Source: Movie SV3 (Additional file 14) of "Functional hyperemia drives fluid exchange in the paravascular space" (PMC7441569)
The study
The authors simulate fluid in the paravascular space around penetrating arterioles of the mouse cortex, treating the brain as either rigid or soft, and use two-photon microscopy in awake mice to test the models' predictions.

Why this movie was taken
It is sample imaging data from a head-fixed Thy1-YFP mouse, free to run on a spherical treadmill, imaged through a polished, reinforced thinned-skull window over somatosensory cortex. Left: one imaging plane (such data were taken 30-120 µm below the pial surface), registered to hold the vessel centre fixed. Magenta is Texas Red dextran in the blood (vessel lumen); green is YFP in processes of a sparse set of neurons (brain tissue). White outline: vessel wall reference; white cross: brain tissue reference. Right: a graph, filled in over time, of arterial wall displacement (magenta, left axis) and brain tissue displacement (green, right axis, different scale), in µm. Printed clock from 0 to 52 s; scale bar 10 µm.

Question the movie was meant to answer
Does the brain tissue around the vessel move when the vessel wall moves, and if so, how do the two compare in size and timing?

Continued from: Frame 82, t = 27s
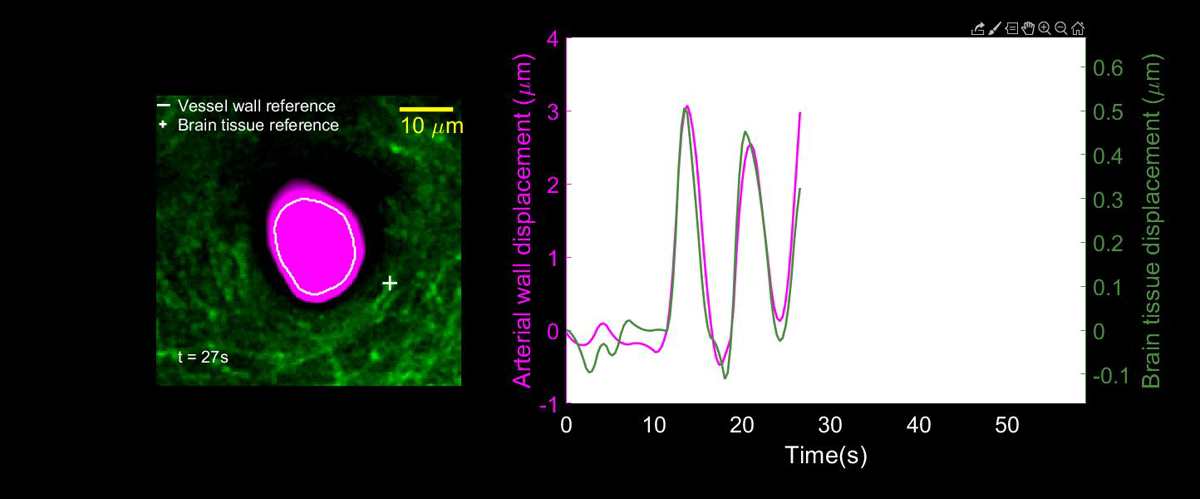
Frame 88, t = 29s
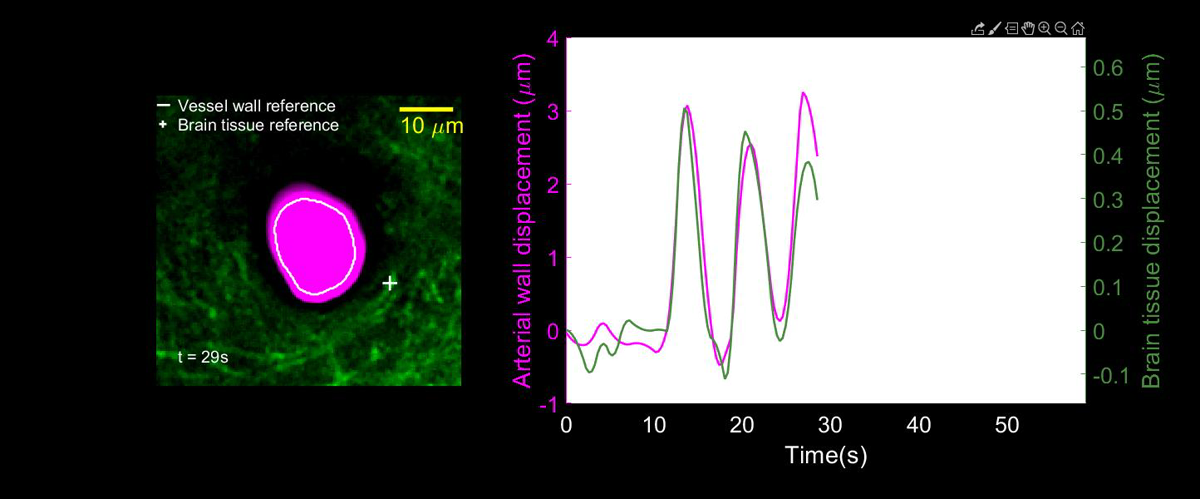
The arteriole's third dilation has peaked and is reversing, probably as smooth muscle tone returns. The wall reaches about 3.25 µm near 26.9 s, the largest excursion so far, turns abruptly, then falls at increasing speed to 2.4 µm. The Texas Red-filled lumen pulls back mainly at the broad unlabelled band; its flank facing the tissue reference stays about as far out.

The YFP-labelled tissue keeps moving outward for roughly half a second after the wall turns, peaking near 0.38 µm, then recoils to 0.30 µm. This reverses the order at the first two peaks, so tissue lead is not a fixed property and pressure set by wall speed alone no longer explains the timing. Local wall motion could matter: the nearest flank remains dilated while the far end retracts. Viscous tissue or slow fluid redistribution might also delay recoil. Tissue still moves about one eighth as far as the wall, supporting coupling, though shifting neuropil detail leaves out-of-plane motion possible.

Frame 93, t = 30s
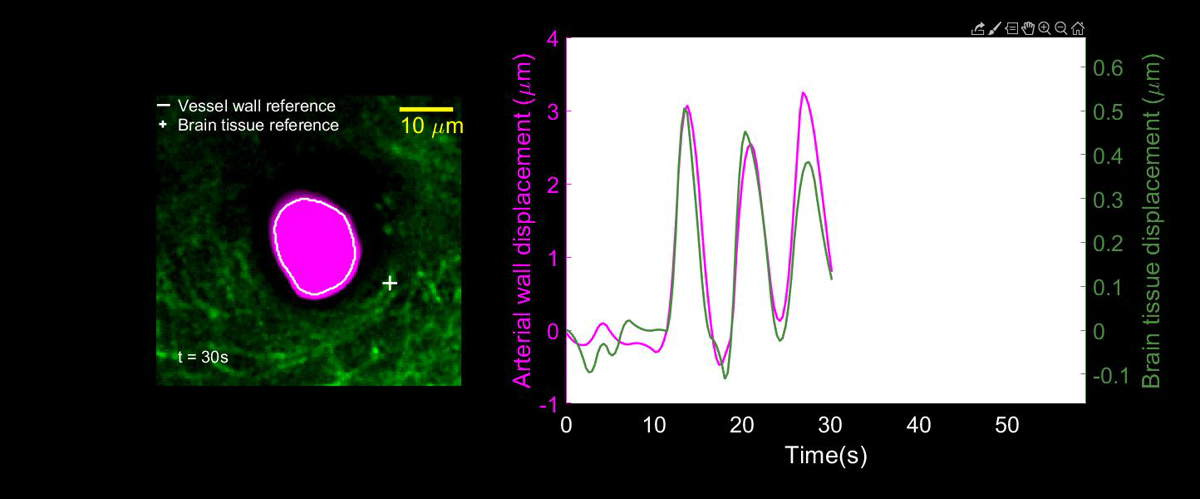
The arteriole is in steady recoil from its third dilation, probably as smooth muscle regains tone. The wall moves in from 2.4 to about 0.8 µm at roughly 1 µm/s, similar to the second recoil and slower than the first. The Texas Red-filled lumen now narrows on the flank facing the tissue reference as well, leaving most of the remaining spill toward the broad unlabelled band.

The YFP-labelled tissue recoils alongside, from 0.30 to 0.12 µm, about one ninth of the wall's travel. It still keeps about a third of its peak displacement and the wall only a quarter, so tissue trails slightly, whereas it ran ahead in the first recoil. Delayed elastic recovery or slow refilling of the paravascular space could explain this. However, small rounded YFP profiles become clearer in the gap beside the vessel as it shrinks; they probably enter the plane, which strengthens the case that out-of-plane motion contributes.

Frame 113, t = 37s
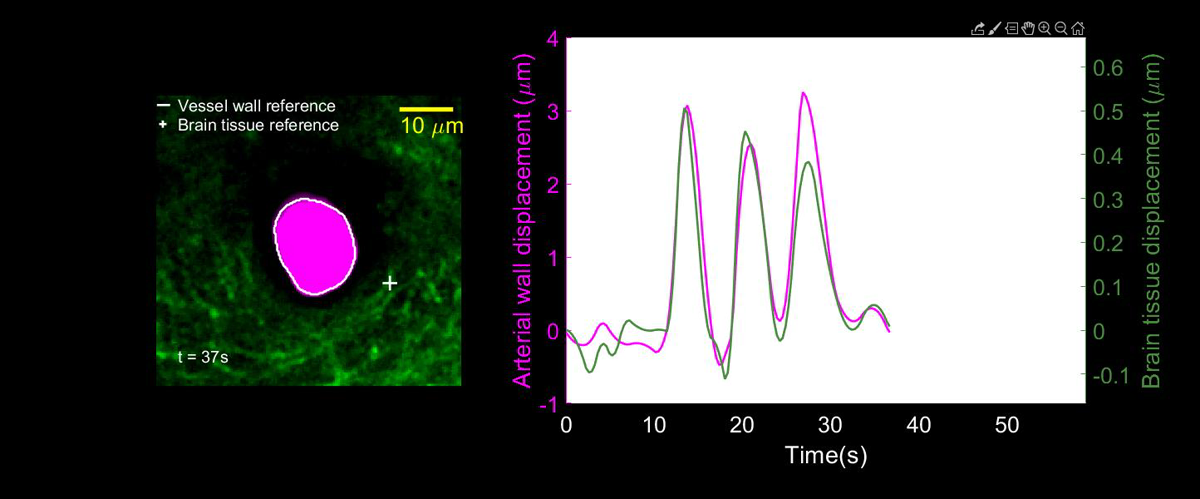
The arteriole has settled back to resting calibre, probably because smooth muscle tone has recovered and is being held. Its recoil slows to a trough near +0.12 µm at 32.5 s, taking about twice as long as the first recoil and without overshooting. A small outward swell to 0.3 µm peaks near 35 s, then falls to about zero. The lumen fits its outline again, apart from a thin rim of plasma toward the broad band.

The swell comes roughly 8 s after the third peak, close to the earlier spacing, but is under a tenth as large. A persisting vasomotion rhythm that has lost its drive could explain this, perhaps because running stopped.

The YFP-labelled tissue no longer trails: it reaches zero at 32.5 s, then rises to 0.06 µm and falls almost with the wall. That shared timing suggests coupling even in small movements, although the excursion is within early baseline wobble, so its higher ratio to the wall, near one third, is unreliable.

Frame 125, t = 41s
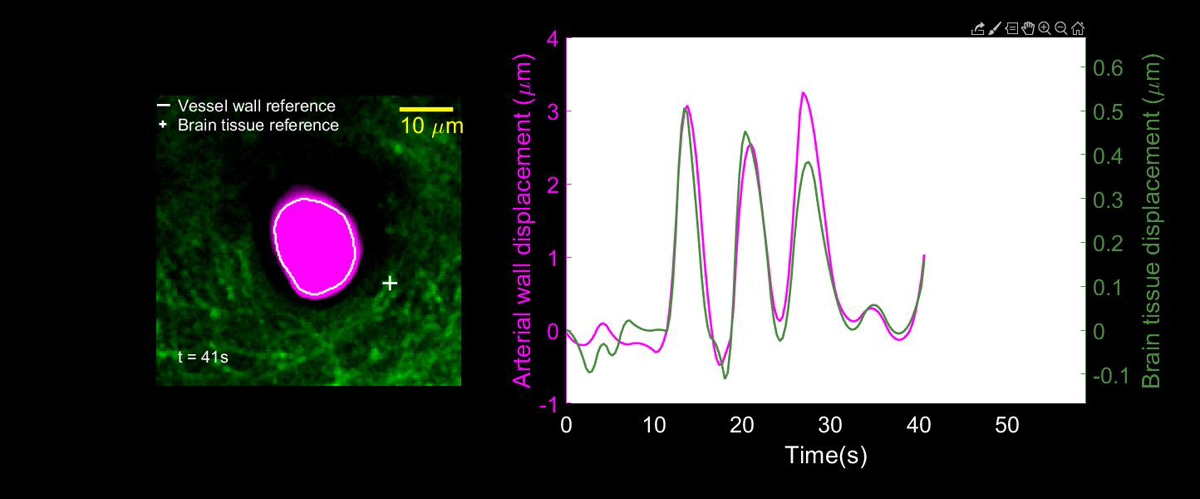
The arteriole starts a fourth dilation, probably because its smooth muscle is relaxing strongly again after a weak cycle. The wall reaches a shallow trough near -0.12 µm at 38 s, then accelerates to about +1.05 µm. Texas Red plasma spills past the outline first toward the broad unlabelled band, then also toward the tissue reference. This onset falls about 14 s after the third, roughly two of the earlier 7 s intervals, with the small swell between them. My suggestion that the rhythm had lost its drive therefore needs softening: its amplitude may wax and wane, although renewed running could also explain the restart.

The YFP-labelled tissue turns within about a frame of the wall and rises from near zero to 0.17 µm, about one seventh of the wall's travel. It begins moving while the neuropil's detail still looks steady, which favours in-plane coupling. Detail changes clearly only by 41 s, so out-of-plane motion, from running or from the dilation itself, could contribute to the later displacement.

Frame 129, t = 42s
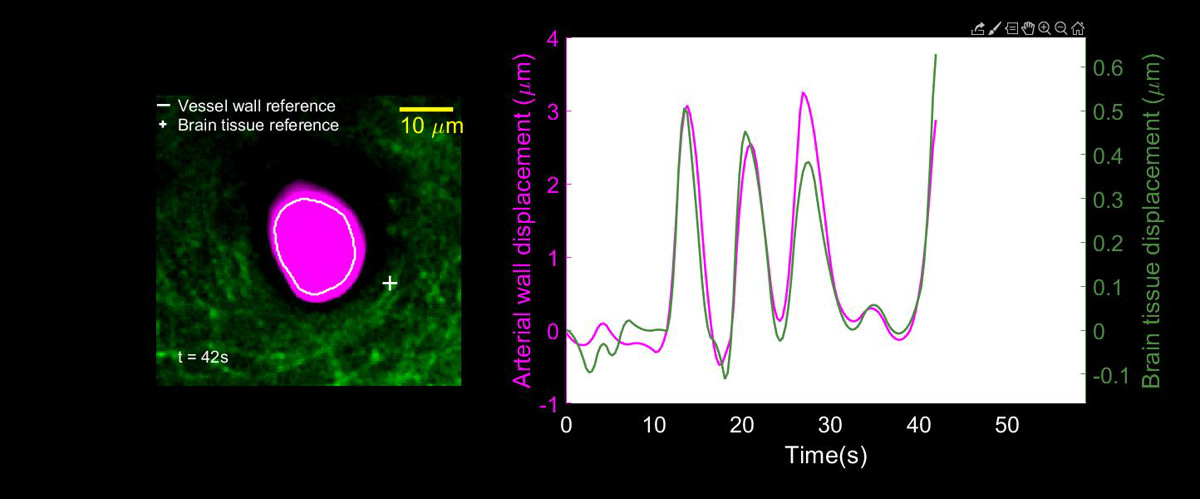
The arteriole's fourth dilation is in full swing, probably as smooth muscle continues to relax. The wall moves from about 1.05 to 2.9 µm at roughly 1.4 µm/s, without a clear stop. Texas Red plasma spreads furthest toward the broad unlabelled band, but the lumen also advances to nearly 2 µm beyond its outline on the flank facing the tissue reference.

The YFP-labelled tissue accelerates with the wall, rising from 0.17 to about 0.63 µm, its largest excursion so far. It has moved about a fifth as far as the wall since their troughs, against an eighth in the third dilation, although the wall is no faster or further out. Yet neuropil on opposite flanks has parted by about 0.7 µm, little more than at the same stage of the third dilation. The tissue around the vessel is therefore probably spreading in the usual proportion, while the reference point gains extra outward travel, either from a sideways shift of the field or because it follows nearby wall expansion more closely. The YFP-labelled processes beside it also change appearance during this rise, so out-of-plane motion may inflate the displacement.

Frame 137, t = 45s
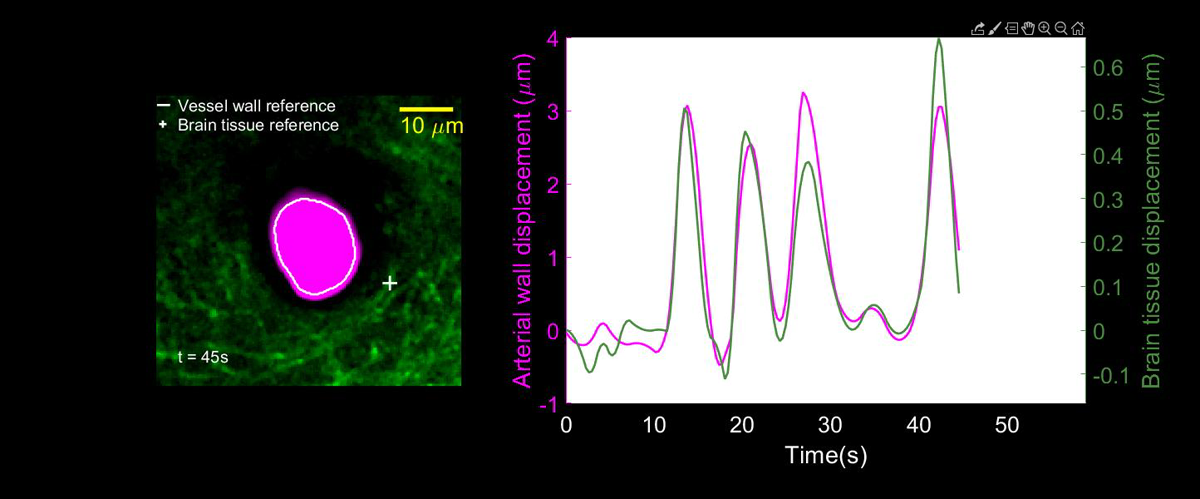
The arteriole's fourth dilation peaks and reverses, probably as smooth muscle regains tone. The wall levels off near 3.05 µm at about 42.5 s, then recoils to 1.1 µm at roughly 1 µm/s on average. Texas Red plasma still spills toward the broad unlabelled band, and the flank facing the tissue reference remains about 1 µm outside its outline.

The YFP-labelled tissue peaks at about 0.66 µm, at most a frame before the wall, then falls to 0.09 µm. It has lost almost 90% of its peak and the wall under two thirds, so their ratio drops from about a fifth to a thirteenth. This strong lead is not shared by the tissue as a whole: neuropil on opposite flanks has lost only about two thirds of its extra separation, close to the wall's share. Elastic recoil with the wall fits that wider motion, while the reference point's faster return probably includes a sideways shift of the field. The rounded YFP profiles beside the vessel fade while more distant processes sharpen, so out-of-plane motion could exaggerate it too.

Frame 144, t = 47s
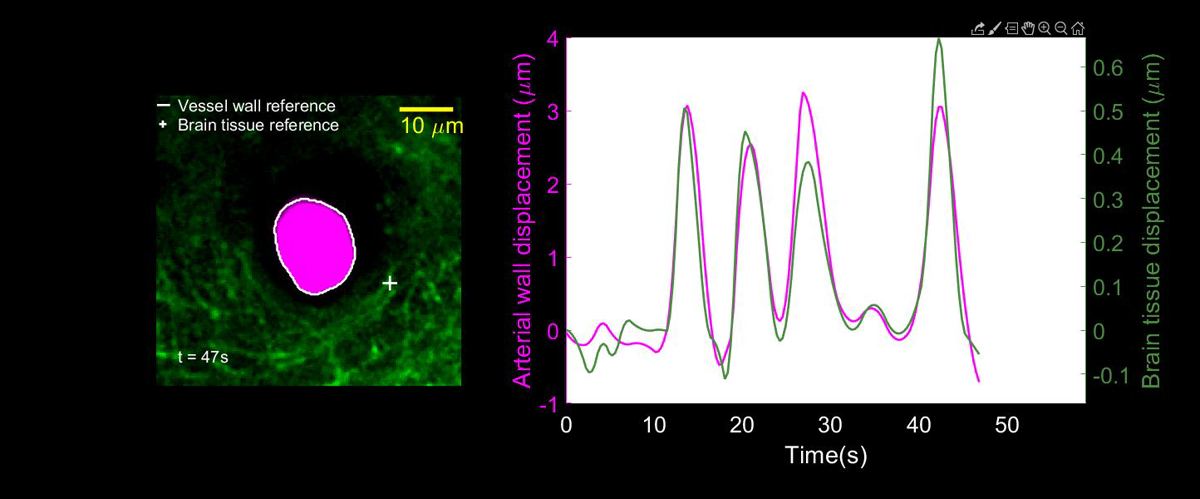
The arteriole recoils past its resting calibre into its deepest constriction so far, probably because its smooth muscle contracts beyond baseline tone. The wall moves from about +1.1 to -0.7 µm, crossing zero near 46 s and slowing without yet turning. The plasma spill toward the broad unlabelled band disappears, and the lumen edge there now lies just inside its outline.

The YFP-labelled tissue reaches zero while the wall is still about 0.4 µm outward, then bends sharply and creeps only to -0.05 µm. From that bend it moves about a twentieth as far as the wall, against a fifth during the preceding rise. This could suggest tissue that resists being drawn past its resting position, but neuropil on opposite flanks keeps closing in, by about 0.5 µm, in much the same proportion to the wall as during the rise. The bend therefore probably belongs to the reference point rather than to the tissue as a whole. The flanks end about 0.2 µm closer than before this dilation, but lay almost as close during the opening rest, so suction past a true resting position is not proven. The neuropil's detail is fairly steady by the end, favouring in-plane movement.

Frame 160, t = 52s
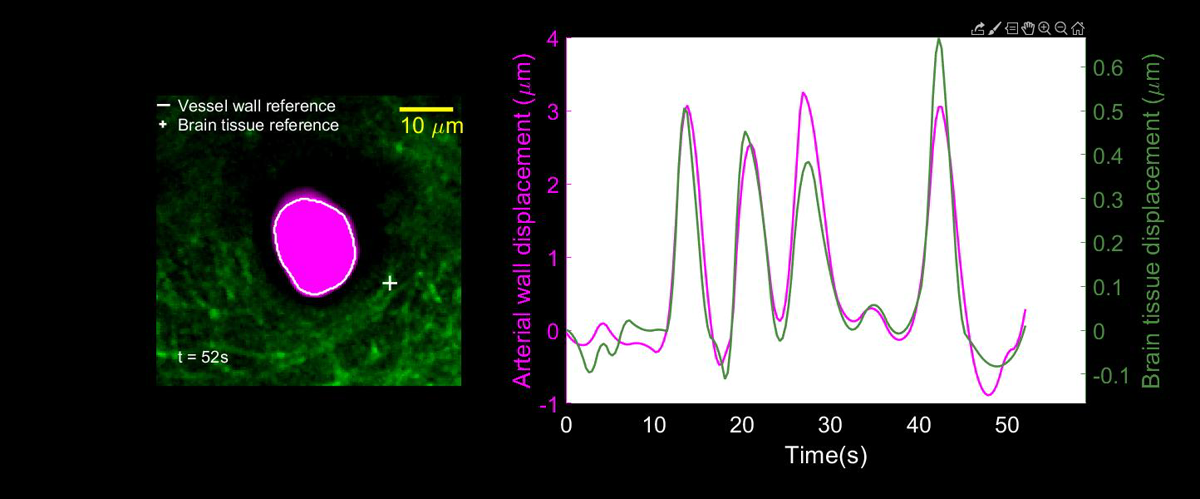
The arteriole ends its constriction and starts to reopen, probably as smooth muscle tone eases from its peak. The wall turns near 48 s at about -0.9 µm, its deepest constriction, pauses near -0.25 µm around 50.5 s, then accelerates to +0.3 µm. Plasma crosses the outline toward the broad unlabelled band while the plotted wall is still inward, so the trace does not follow that end alone. This onset comes about 10 s after the last, so any vasomotion is irregular.

The YFP-labelled tissue sinks to -0.08 µm and turns about a second after the wall, then climbs to about zero. Viscoelastic tissue or slow paravascular refilling could cause such a delay, although it is within baseline wobble and the neuropil on opposite flanks does not clearly share it. Neuropil detail stays fairly steady through the turn.

Across four large dilations, tissue moved outward each time, peaking at 0.4-0.65 µm against plotted wall values of 2.5-3.25 µm, nearly together but in varying order. Because the plotted wall value is nearly twice the lumen edge's own advance of about 1.5-1.9 µm, tissue moved roughly a fifth to over a third as far as the edge. That argues for compliant rather than rigid brain; fluid flow itself was not seen, and brain motion limits the exact ratios.

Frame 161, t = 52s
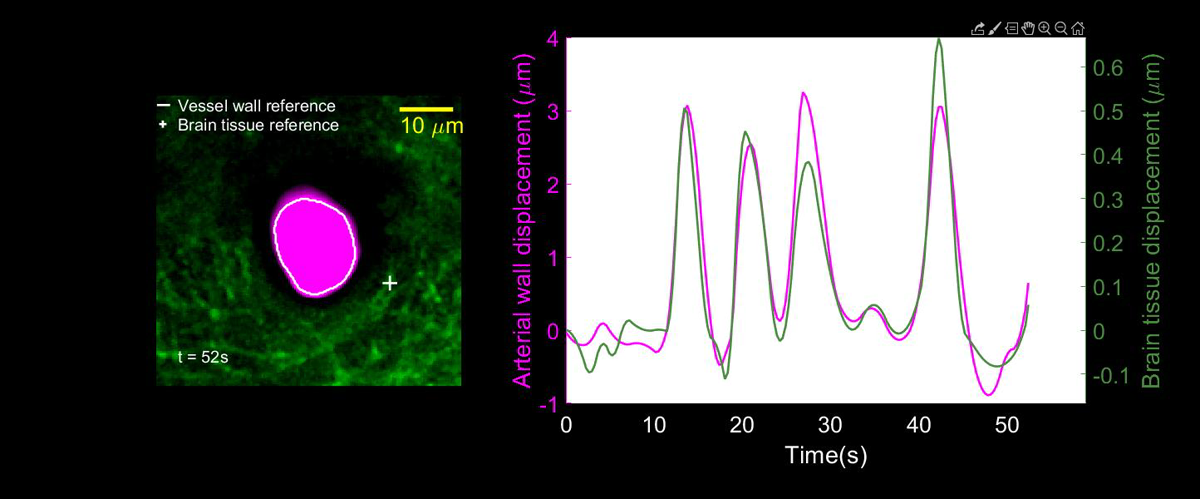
The arteriole carries on widening as the recording ends, probably entering a fifth dilation as its smooth muscle keeps relaxing. In about a third of a second the wall moves from +0.3 to roughly +0.65 µm, around 1 µm/s and not slowing. Texas Red plasma spreads further toward the broad unlabelled band, and a thin rim now shows on the flank facing the tissue reference as well.

The YFP-labelled tissue moves outward alongside, from about 0.01 to 0.06 µm, roughly one seventh of the wall's step and within the range of earlier rises. Its delay at the trough therefore does not stop it from following once the wall speeds up. The neuropil blurs during this step, as it did when the earlier dilations took off, so the mouse has probably begun to move, and brain motion could account for part of a 0.05 µm shift. The recording stops before the peak, so this event cannot show whether tissue or wall would turn first.

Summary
A penetrating arteriole changes calibre within soft cortex, probably through smooth muscle relaxation and contraction; the muscle was not labelled. Fluid and unlabelled layers lie between its Texas Red-filled lumen and the YFP-labelled neuropil, so wall movement could reach the tissue as fluid pressure or through solid contact.

For 10 s the arteriole stayed near rest. It then dilated four times, peaking near 13.7, 21, 26.9 and 42.5 s with plotted wall displacements of about 3.1, 2.55, 3.25 and 3.05 µm. These match changes in lumen diameter; the lumen edge itself advanced about 1.5-1.9 µm on average. The tissue moved outward each time, peaking at about 0.5, 0.45, 0.38 and 0.66 µm. A small swell near 35 s barely moved either. The wall passed inside resting calibre near 17.5 s (-0.45 µm) and 48 s (-0.9 µm); the plotted tissue followed with weak dips of about 0.1 µm, 0.6 to 1 s later. A fifth dilation was starting at 52 s. Tissue recovery after each dilation suggests elastic behaviour.

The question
Yes: the tissue moves when the wall moves, but less. Peak tissue displacement is roughly one eighth to one fifth of the plotted wall value, or about a fifth to over a third of the lumen edge's own advance. Peaks fall within about 0.6 s of each other: tissue leads at 13.7 and 21 s, trails at 27 s, and nearly coincides at 42.5 s. The plotted traces by 25, 41 and 52 s show this best; their similar heights reflect a sixfold axis difference. Neuropil on opposite flanks also moves apart and together with the wall, by 0.6-0.8 µm at each dilation and with no clear lag, which a shift of the whole field could not produce.

The movie answers the question clearly for co-movement and partly for size and timing. It shows one vessel, with brain motion at the dilation onsets. It favours compliant over rigid brain, but shows neither fluid flow nor pressure.

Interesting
1. The plotted tissue response varies nearly twofold: the third dilation, the largest, moved the reference point least and the fourth moved it most. Yet the separation of opposite flanks stayed close to a quarter of the plotted wall value throughout. The coupling is therefore probably steadier than the single point suggests, and a sideways shift of the field may add much of the variation and some of the leads and lags; I am fairly confident of the steadiness, less of the cause. Tracking tissue on all sides in a volume, against a distant landmark, would test it.

2. The lumen expands unevenly, most toward the broad unlabelled band and away from the tissue reference. That side may be softer or richer in fluid, or the vessel may be tilted there, as its fuzzier edge hints. I am fairly sure of the asymmetry but not its cause. Labelled endfeet, a fluid tracer and a depth stack would separate these.

3. The neuropil blurs as every dilation takes off, including the fifth, yet stays sharp during equally fast recoils. This points to bouts of body movement, which are known to drive dilations that can pass for vasomotion (PMC8802326); behaving mice can also shift the brain several microns in depth (PMC7318612). The first three onsets came about 7 s apart, then became irregular, so a vasomotion rhythm is possible but my confidence in it is low. No running record is shown. Treadmill and smooth muscle calcium signals would settle it.

